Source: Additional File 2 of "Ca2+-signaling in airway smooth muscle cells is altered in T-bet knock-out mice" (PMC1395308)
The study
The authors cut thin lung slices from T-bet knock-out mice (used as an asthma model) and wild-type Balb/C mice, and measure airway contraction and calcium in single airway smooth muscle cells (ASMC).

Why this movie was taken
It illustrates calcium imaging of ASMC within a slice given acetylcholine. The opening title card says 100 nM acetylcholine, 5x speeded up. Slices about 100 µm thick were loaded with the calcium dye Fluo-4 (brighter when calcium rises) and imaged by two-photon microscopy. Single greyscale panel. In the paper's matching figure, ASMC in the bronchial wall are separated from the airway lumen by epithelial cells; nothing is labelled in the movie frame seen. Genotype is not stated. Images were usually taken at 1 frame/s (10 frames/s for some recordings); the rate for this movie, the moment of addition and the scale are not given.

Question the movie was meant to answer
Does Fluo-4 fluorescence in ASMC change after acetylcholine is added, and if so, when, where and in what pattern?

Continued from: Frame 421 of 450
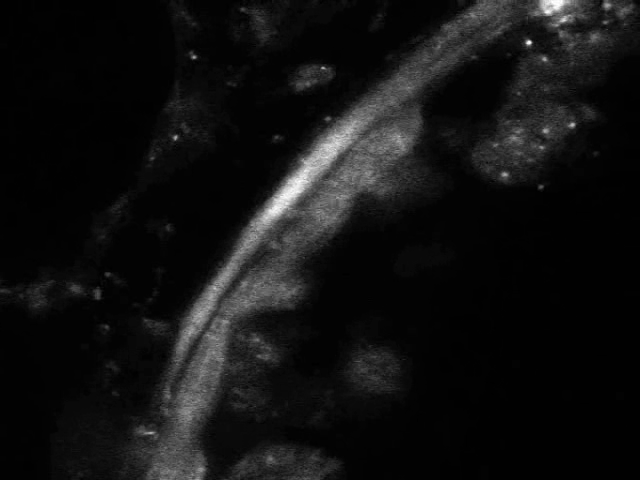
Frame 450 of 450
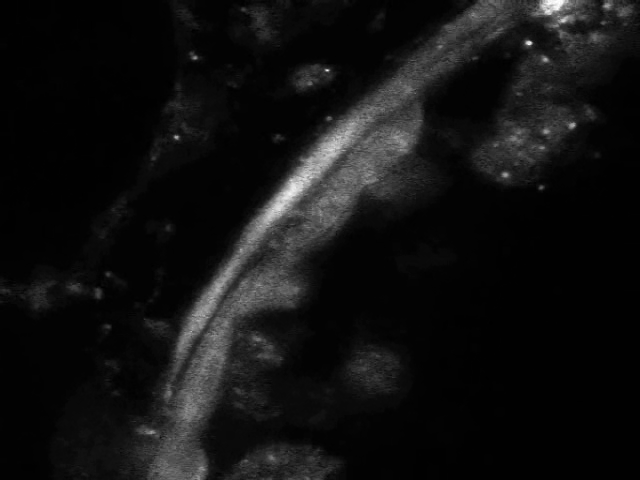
The second smooth muscle cell releases calcium once more: its Fluo-4 signal brightens within the first 10 movie frames to about 2.2 times baseline, a little lower than before, then fades. The peak again comes about 30 movie frames after the last, so the oscillation continues. At the usual one image per second, a cycle lasts about six or seven seconds.

The first cell shows no matching spike. Its signal eases down further along the spindle, yet stays well above baseline, so removal probably slightly exceeds continuing release and entry. The outer upper strand gives another weak, broad rise.

By the movie's end, the muscle has gone from a quiet baseline to unsynchronised signals: a declining plateau in one cell, slow oscillation in another, weak irregular pulses in the outer upper strand. Acetylcholine is the likely cause, though its arrival is not marked. The presumed epithelium shows no comparable rise. The wall keeps the inward position it reached, with flanking landmarks nearly 3% closer than at rest, so modest narrowing has probably been sustained as the first cell's calcium falls.

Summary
Acetylcholine probably stimulates muscarinic receptors on airway smooth muscle. From other work, the resulting IP3 opens calcium channels in the sarcoplasmic reticulum, calcium feeds back on those channels, and pumps clear it, giving repeated waves (PMC3723852). Each image is held for about five movie frames, as fivefold playback of one image per second would give, so times in seconds below are probable.

The presumed muscle strip stayed quiet from frame 101 to 245. At 246 one spindle-shaped cell rose abruptly, together with the inner strand at the strip's upper end. A lower, second cell followed one image later, and the outer upper strand at 266. The first cell rose again at 286, held a plateau, then declined slowly but stayed above baseline at 450. The second cell pulsed repeatedly, peaking near 256, 306, 336, 371, 401 and 431. The outer upper strand gave weaker, less regular rises. The presumed epithelium showed no comparable rise.

The wall probably contracted. Landmarks were still until the first rise, then moved toward the lumen, and those flanking the wall came nearly 3% closer by 421 and stayed there. Rigid drift or rotation cannot bring them together, although tilt or focus change could contribute.

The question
The movie largely answers this. Fluo-4 fluorescence clearly rises in at least three, probably four, muscle cells: 101–245 give the quiet baseline, 246 the first response, 252 the second cell, 266 the outer upper strand. The signals are confined to the muscle strip and are not synchronised. The first cell gives two large rises and then a declining plateau, its peaks clipped by the recorded brightness range. The second gives a large first rise, then pulses every 30 to 35 movie frames from 306, probably six or seven seconds, or about nine per minute. Human lung slices show 0.5 to 11 per minute, depending on agonist (PMC3723852).

The moment of acetylcholine addition is unmarked, so latency cannot be measured, and no control excludes spontaneous activity. Genotype is not stated, so the movie says nothing about the effect of T-bet loss.

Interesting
1. Neighbouring muscle cells differ in pattern: a plateau in one (frames 291–450), slow oscillation in another, weaker pulses in a third. They may differ in receptors, IP3 sensitivity or stores. The difference is clear, its cause is not. Faster imaging over several acetylcholine doses, with and without gap-junction blockers, would separate intrinsic differences from coupling.

2. Calcium stays raised far longer than its abrupt onset: the first cell holds a plateau, and the second stays at about twice baseline between pulses. Calcium entry may support continued release. I am confident of the persistence but unsure of the source. Removing external calcium or blocking store-operated entry would test entry; blocking IP3 receptors would test release.

3. The wall starts to move inward within a few images of the first calcium rise and holds its position as the first cell's calcium falls. Other cells' oscillations, calcium sensitisation, or muscle outside this plane could hold the tension. In other mouse slices, methacholine at 100 nM or more quickly narrows airways and keeps them narrow (PMC1459146), and the paper's companion movie shows an airway nearly closing at the same acetylcholine dose. I am fairly confident of the movement, less so of what sustains it. Tracking landmarks in image stacks, with a calcium-insensitive dye and a Rho-kinase inhibitor, would test it.

